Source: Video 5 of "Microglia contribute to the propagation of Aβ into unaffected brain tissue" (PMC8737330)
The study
The authors work with 5xFAD mice, a transgenic model of Alzheimer's disease that forms amyloid beta (Aβ) plaques, and ask how Aβ pathology comes to appear in previously unaffected brain tissue and whether microglia play any part. They use neuronal grafts, mice with altered microglia, slice co-cultures and live imaging.

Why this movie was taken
It belongs to the in vivo two-photon imaging of cortex in anaesthetised 7–10-month-old mice after a focal laser injury, made through a cranial window. The genotype is not in the caption; the text points to Irf8+/+/Cx3cr1+/-/5xFAD (normal Irf8). Green is GFP in microglia (Cx3cr1 reporter); red is Thiazine Red, applied to the cortex to label Aβ. In the matching figure, asterisks mark the laser ablation. The white arrows in the later frame are not explained. Single merged panel; printed clock 0 to 340 min, 19 frames (the methods state hourly recording, so the exact interval is unsure). Imaging depth 0–70 µm. Scale bar 20 µm.

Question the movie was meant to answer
What do microglia and Aβ-labelled material near a laser lesion do over the hours after injury?

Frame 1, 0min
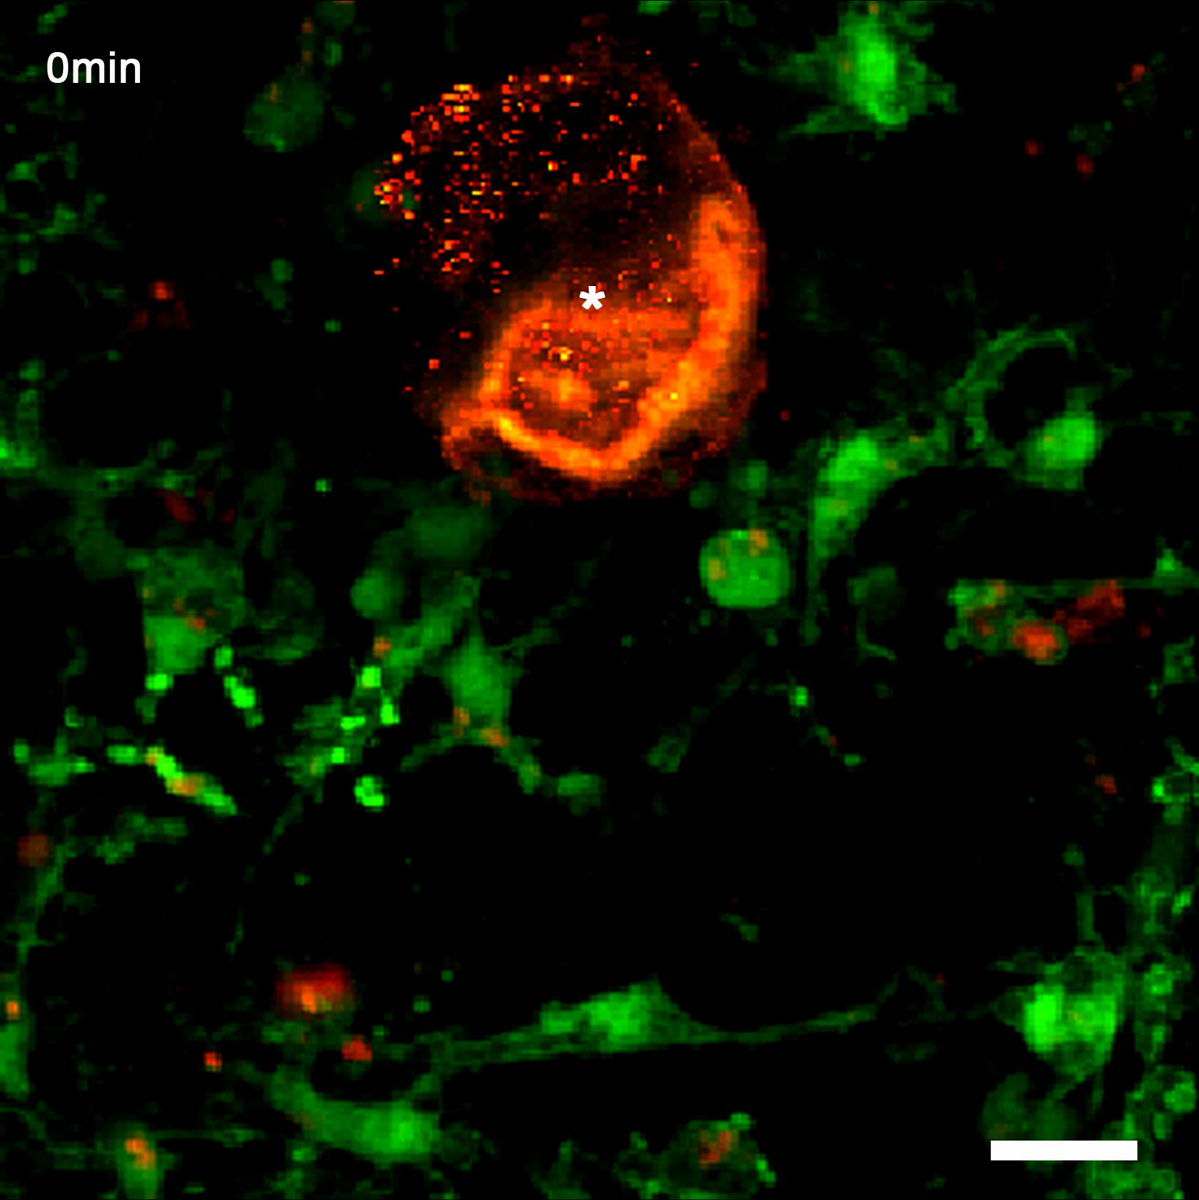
Microglia, the resident phagocytes of the brain, here sit in the cortex of an anaesthetised mouse with amyloid pathology, marked by GFP from the Cx3cr1 locus; Thiazine Red labels Aβ. In healthy cortex they hold their somata in place while fine processes survey the tissue, and damaged cells releasing ATP draw those processes in within minutes. Somata usually follow over hours, if at all. Near plaques, microglia also take up Aβ. The laser injury asks whether cells carrying such material will move toward damage and bring it along.

At clock zero the lesion, roughly 50 µm across, holds almost no microglial GFP, and no closed ring of processes surrounds it yet. Its intense rim and speckle are probably coagulated, autofluorescent or dye-trapping tissue, so I would not read them as plaque. Around it the microglia differ: some are branched, one is stretched out thinly, perhaps along a vessel, and others have beaded processes, which could mean stress or injury. Just below the lesion lies a rounded cell about 12 µm wide, without obvious processes and with small Thiazine Red-positive spots that overlap its body. Similar spots lie in or against other microglia, consistent with ingested Aβ, though a merged projection cannot prove they are inside. A single frame cannot show who is moving.

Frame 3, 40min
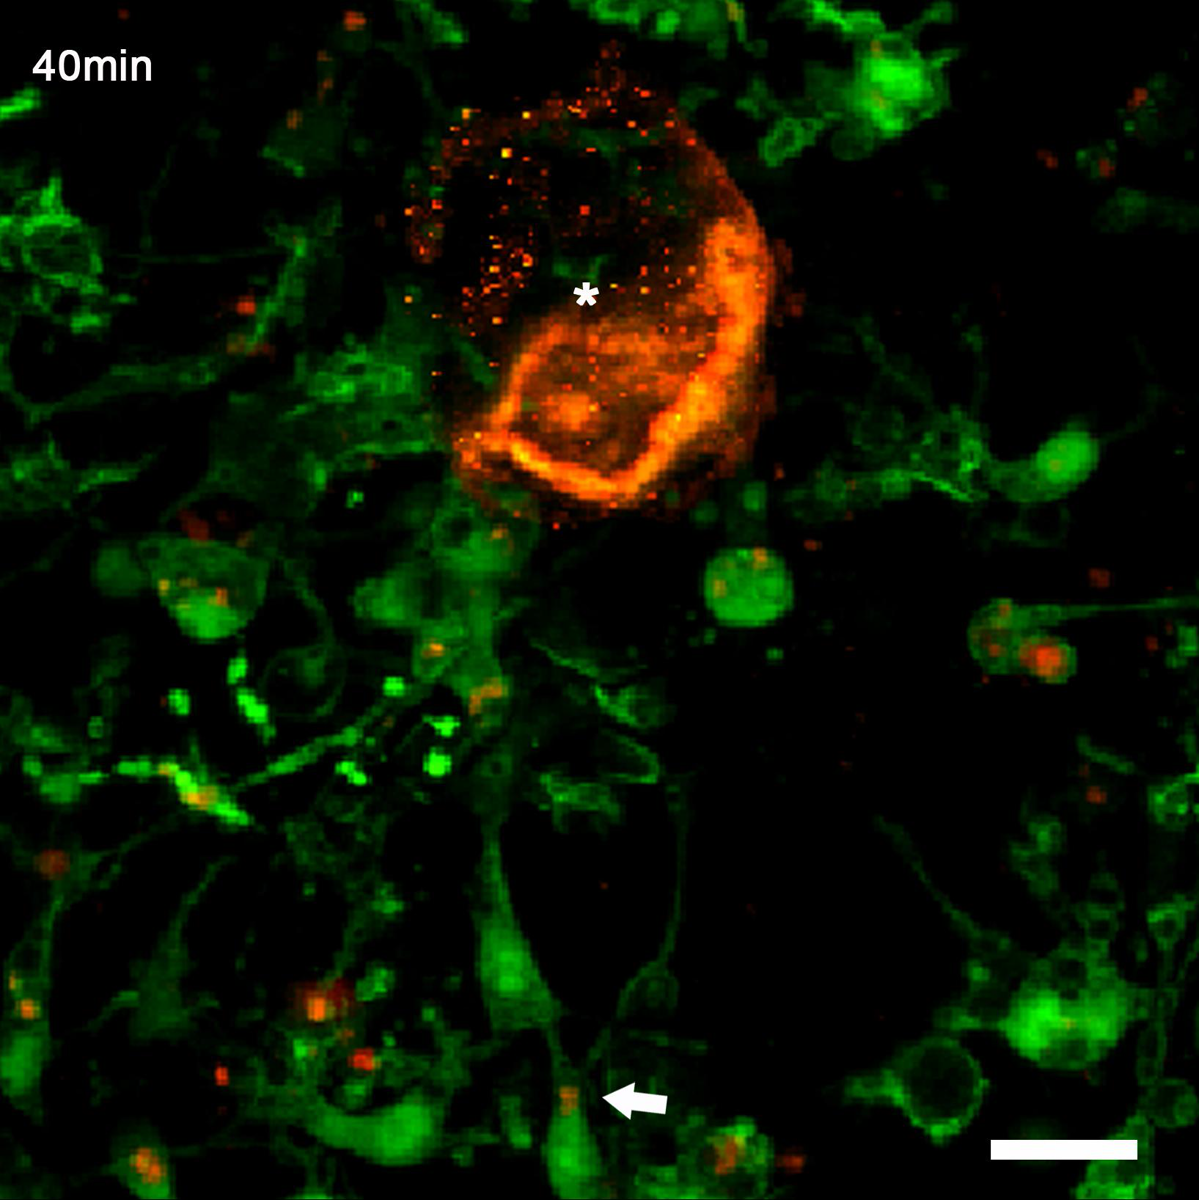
Microglia are now polarising toward the lesion, and at least one appears to be moving its whole body, not just its processes. The thinly stretched cell first grew a broad, ruffled front toward the injury. By 40 min it is a spindle aimed at the lesion, its soma probably about 20 µm from where it began, with the larger step in the last 20 min. That argues against the vessel-bound cell I suggested, and it is faster than the hours I quoted for soma movement.

Behind it, a second spindle cell has come into view with a Thiazine Red spot in its leading neck (arrow), consistent with carried Aβ, although its earlier path is unseen. Ruffled processes have reached the lesion's flank and faint GFP lies within it, but no closed ring has formed. A gradient of ATP or other damage signals probably guides this. The response is uneven: the round, spot-bearing cell stays put, while its branched neighbour spread against the lesion and then disappeared, perhaps out of the imaged depth.

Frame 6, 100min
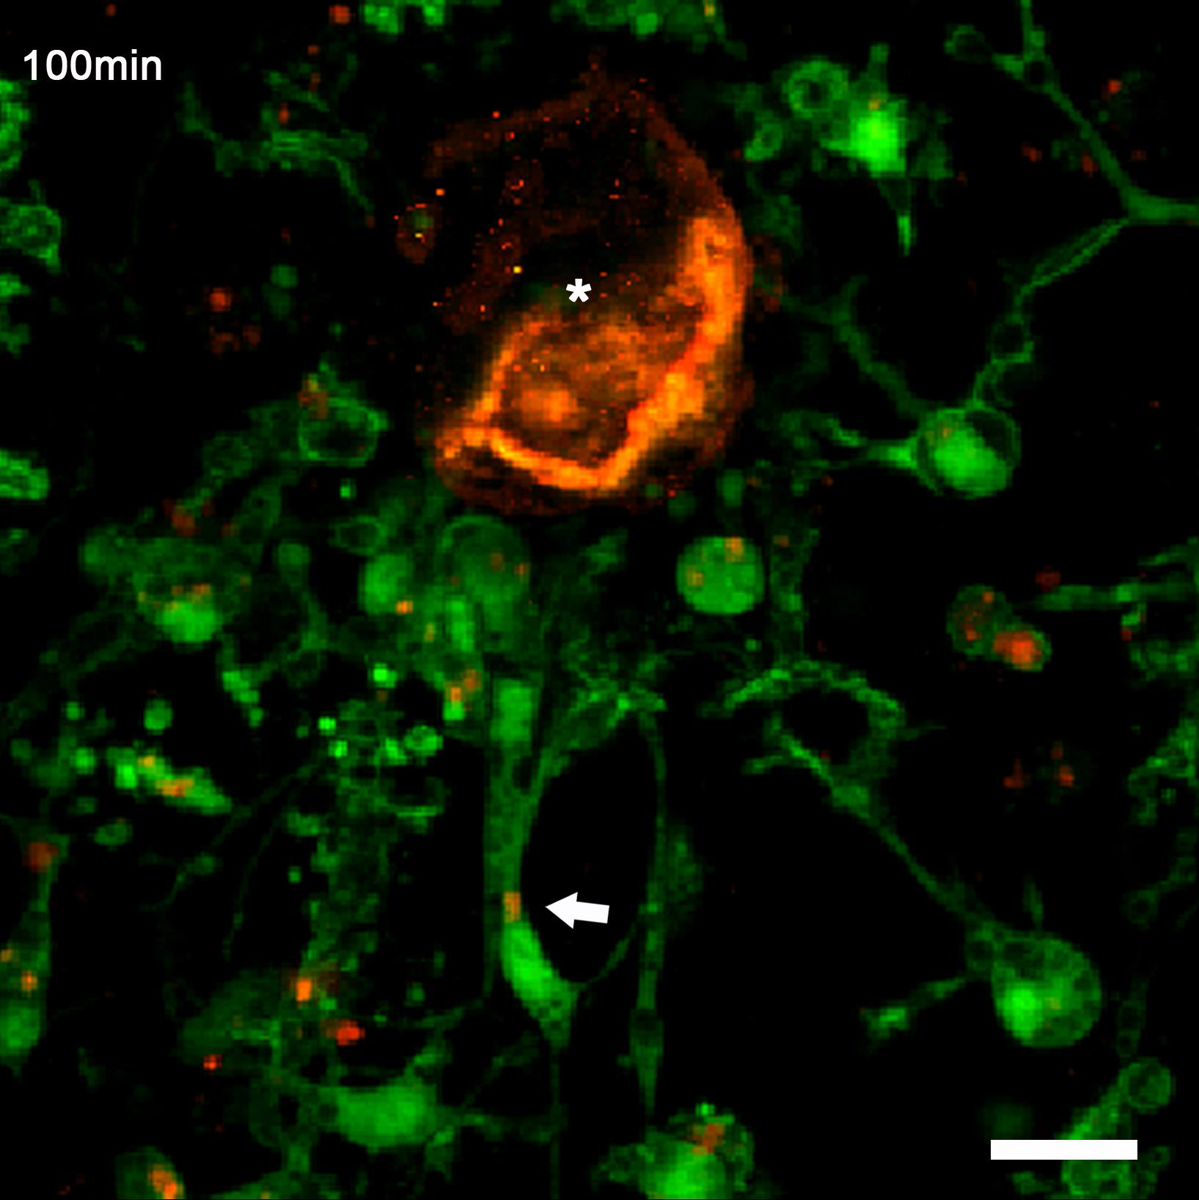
The second spindle cell is now migrating toward the lesion with its Thiazine Red spot. Between 40 and 100 min its soma and the spot (arrow) advance together by about 25 µm, roughly 0.4 µm/min, with the spot held just ahead of the soma. This shared travel strongly supports carriage, probably in a phagosome or lysosome, though not proof that the Aβ is internal. Spots elsewhere, including those in the round cell that stays put, hardly move, which argues against tissue drift or free diffusion.

The leading spindle moves faster: its soma covers about 36 µm, fanning out in front before it nears the microglia gathered below the lesion. Both may be following one damage-signal gradient or a shared tissue track. The follower trails a thin tail, as polarised migrating cells often do.

Other microglia commit less. One to the lesion's side shifts about 10 µm closer, and another extends a long, branched process while its soma stays nearly still. A two-lobed, GFP-filled body lies near the lesion's opposite flank at 60 and 80 min but is gone by 100 min, through departure or depth, so contact there does not last. The carried spot remains over 50 µm from the lesion, so delivery is not shown.

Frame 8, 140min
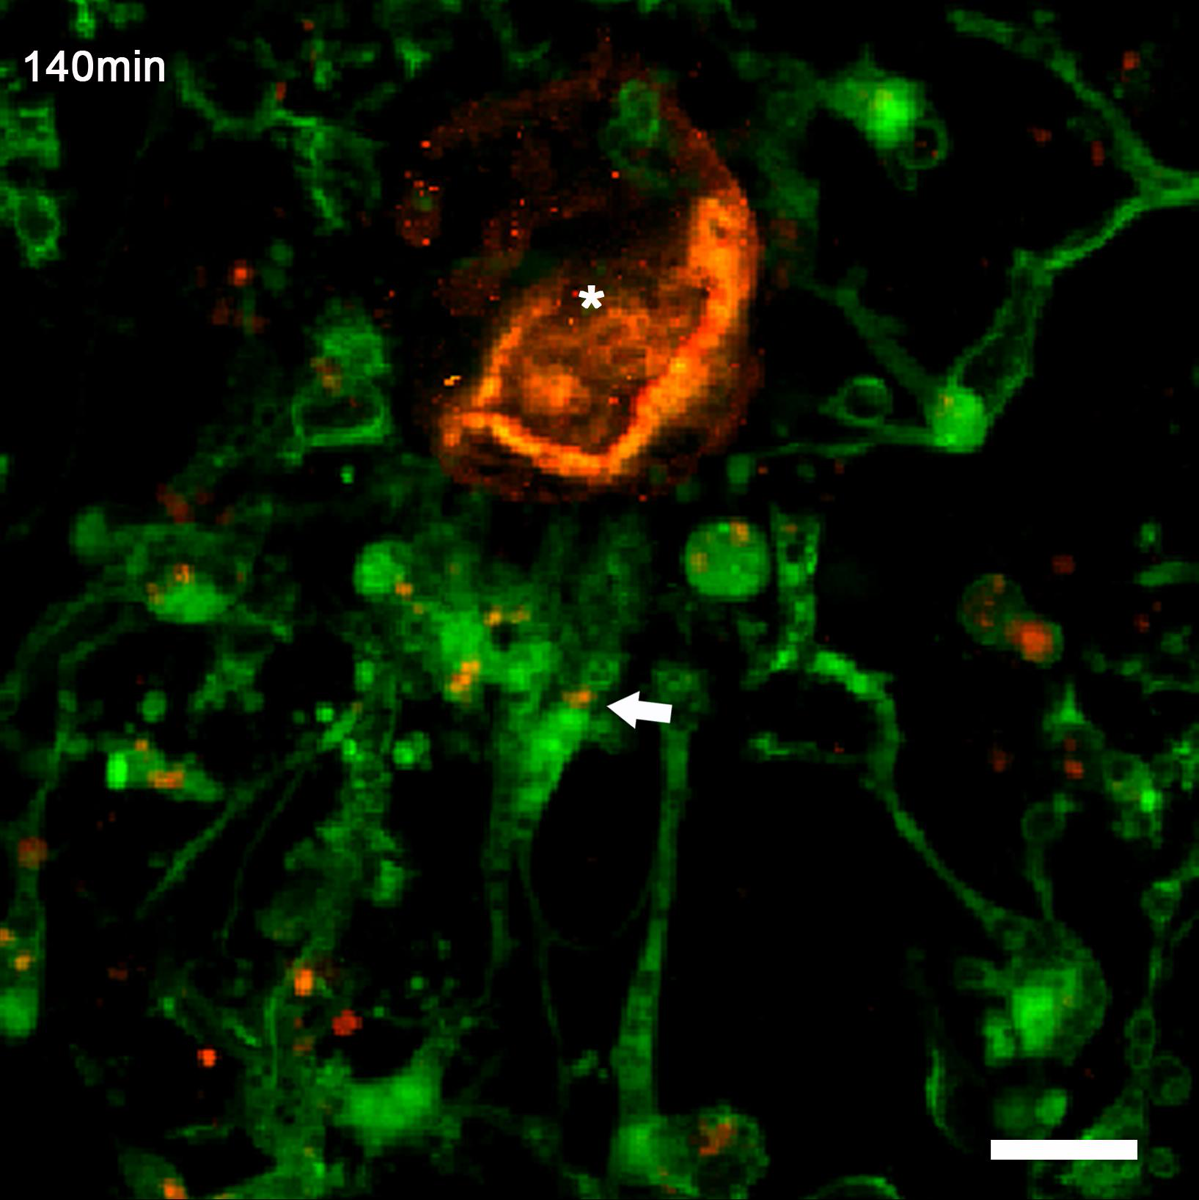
The spot-carrying microglia is accelerating toward the lesion. Its soma and Thiazine Red spot (arrow) advance together by about 28 µm in 40 min, averaging 0.7 µm/min against 0.4 before and reaching 0.8 µm/min in the last 20 min, with the spot still just ahead of the soma. Microglia near laser lesions in other mice averaged about 3 µm per hour, though sampled only every few hours (PMC13476746), so this is probably a brief sprint. In the last 20 min the cell veers toward the side branch of the cellular track, and the spot veers with it. That strengthens the case for carried Aβ over chance overlap. The spot is now about 30 µm from the lesion edge, so delivery is still pending. The leading spindle meanwhile blends into the crowd of microglia below the lesion.

Recruitment is widening. Another microglia has thickened a process aimed at the lesion, with GFP from its soma now extending into the base, perhaps preparing to follow. A more distant cell has consolidated its ruffled arbor into a long process, its soma staying back. New GFP also overlaps the lesion's far end, probably microglial entry, though projection could mislead. The round, spot-bearing cell still has not joined.

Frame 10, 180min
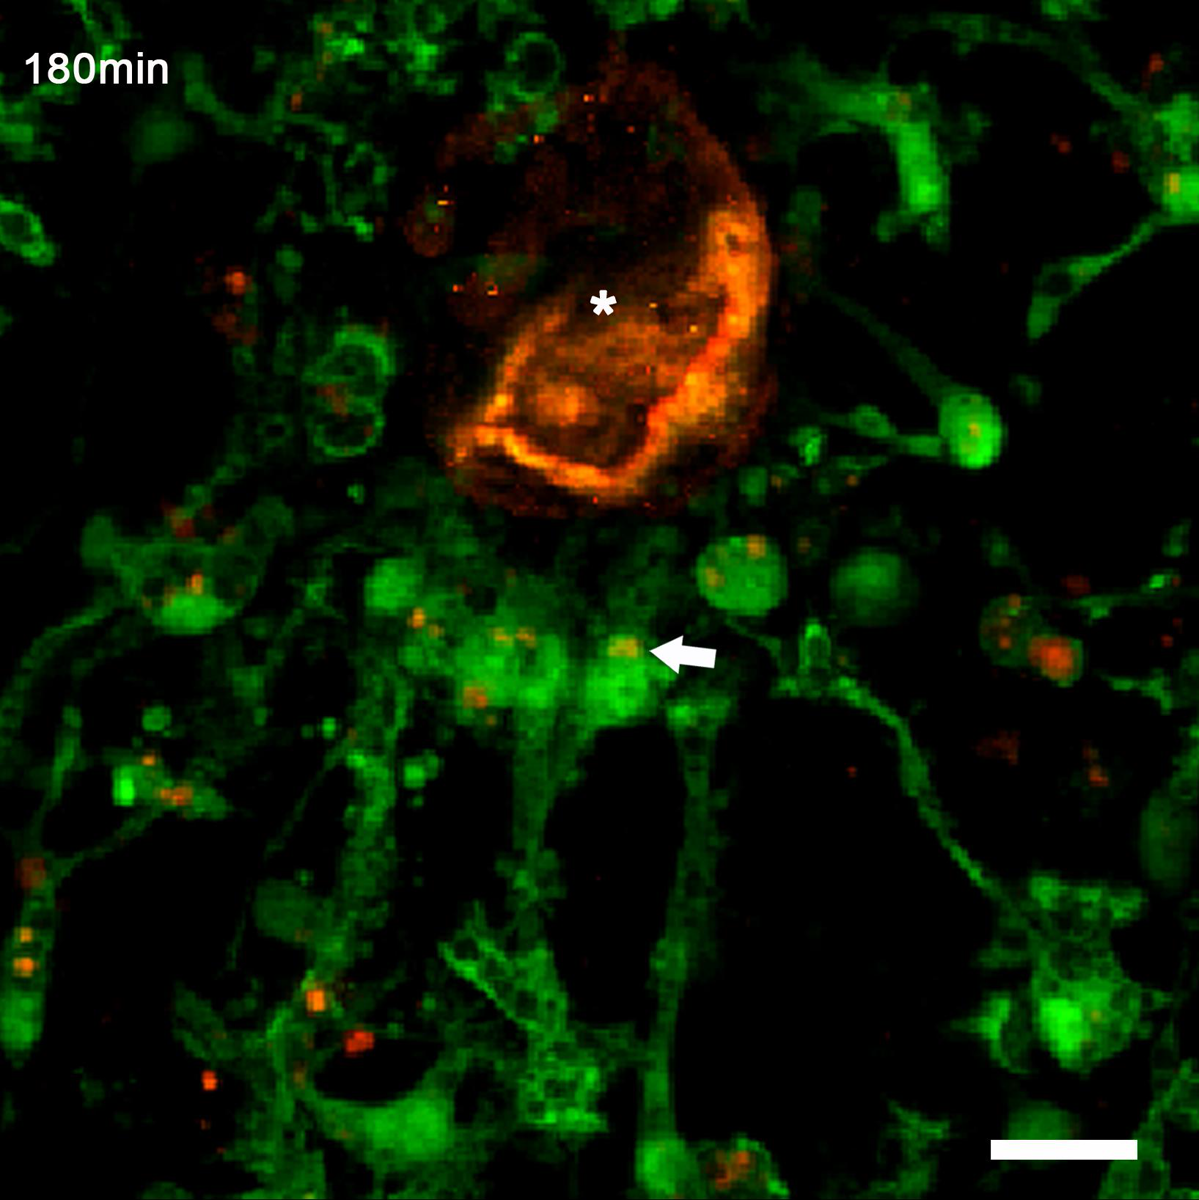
The spot-carrying microglia has stopped migrating and is settling into the cluster beside the lesion. After allowing for slight tissue drift, its soma advanced roughly 12 µm in the first 20 min, then barely moved. The spindle shortened into a rounder cell, with its Thiazine Red spot (arrow) still on the lesion-facing side. The spot rests about 20 µm from the lesion edge, so material consistent with Aβ has been carried into the peri-lesion zone but not into the lesion. Faint GFP fills the gap, probably processes from the clustered cells. Stopping short may reflect crowding, a weakening attractant gradient or a barrier-building role.

Recruitment is not uniform. The distant cell's long process has withdrawn by about 12 µm while ruffles re-expand around its soma, so that extension has not so far committed it to migrating. The cell with the thickened process also keeps its soma back. Beside the round cell, a second smooth, fainter round body has come into view, its origin unseen. Meanwhile a ruffled microglial arbor has appeared behind the cluster, along the migrators' track; its origin is also unseen.

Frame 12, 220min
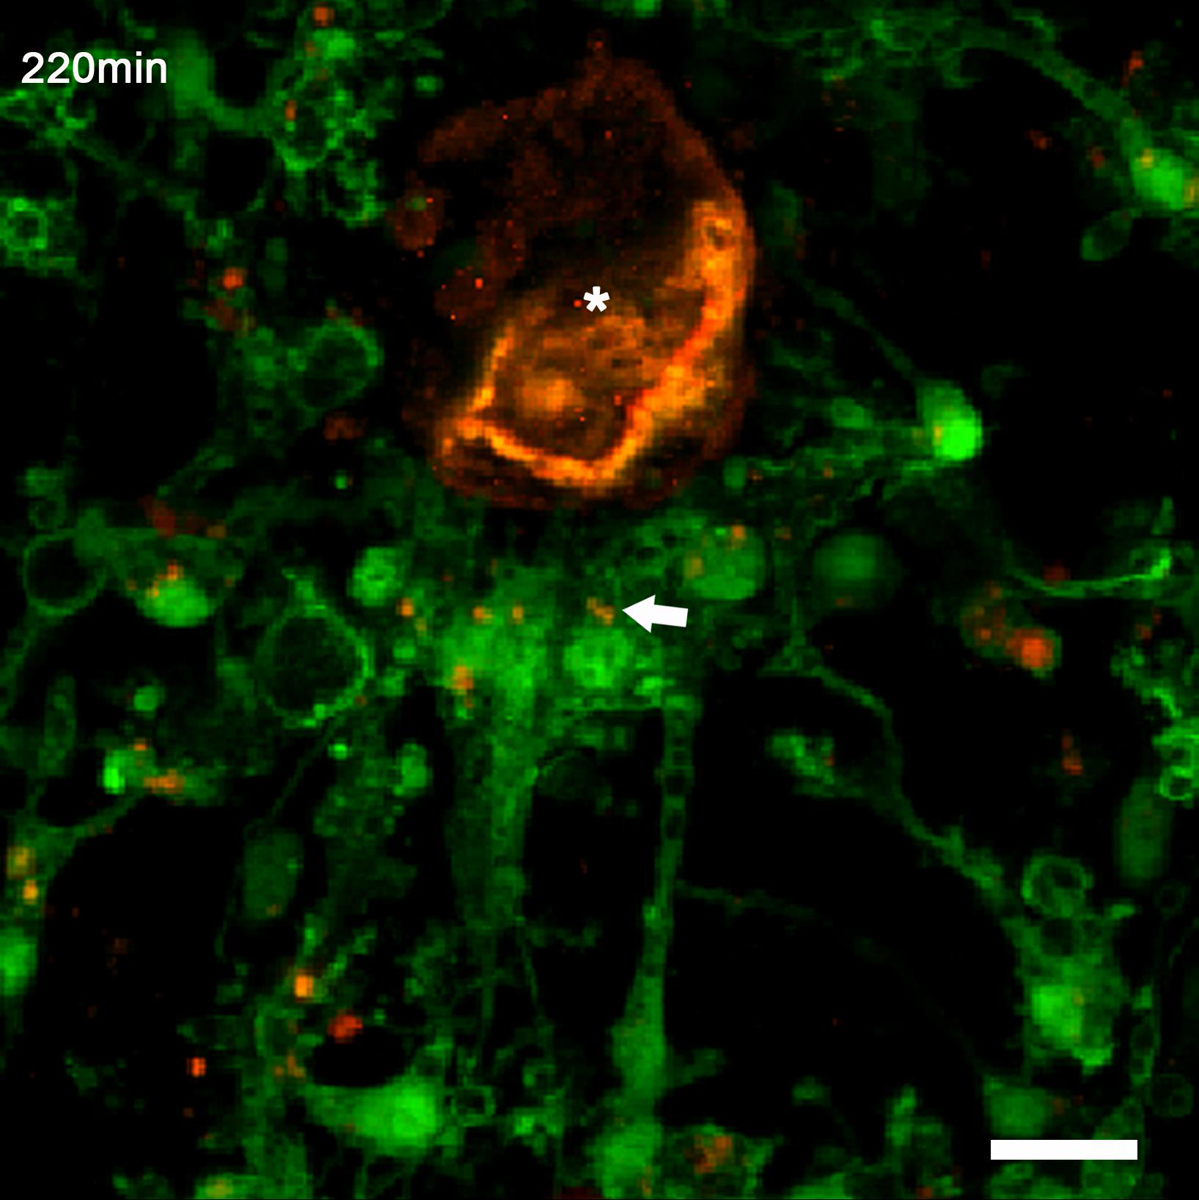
The spot-carrying microglia is now creeping rather than migrating. Discounting tissue drift, its soma and spot (arrow) advance together only about 3 µm in 40 min. The spot splits into small, dimmer puncta about 15 µm from the lesion edge, perhaps rearranged phagosomes or simply a depth change, so it is still not delivery into the lesion.

Instead, the gathered microglia seem to be walling off the near side. The side cell keeps its soma in place but spreads a short process into a feathery web along the lesion's flank, and vacuole-like processes fill the zone beside the round cell. Farther back, a swelling in the base of the side track widens and shifts toward the cluster by some 5–8 µm, while the soma at its base stays put. That is more likely cytoplasm pushed into the process than another microglia following, and it shows no clear Aβ spot.

A GFP ring about 13 µm across appears beside the cluster by 220 min, probably a process wrapping a cell body or a phagocytic cup. The ruffled arbor behind the cluster has gone; retraction, travel or depth could explain that.

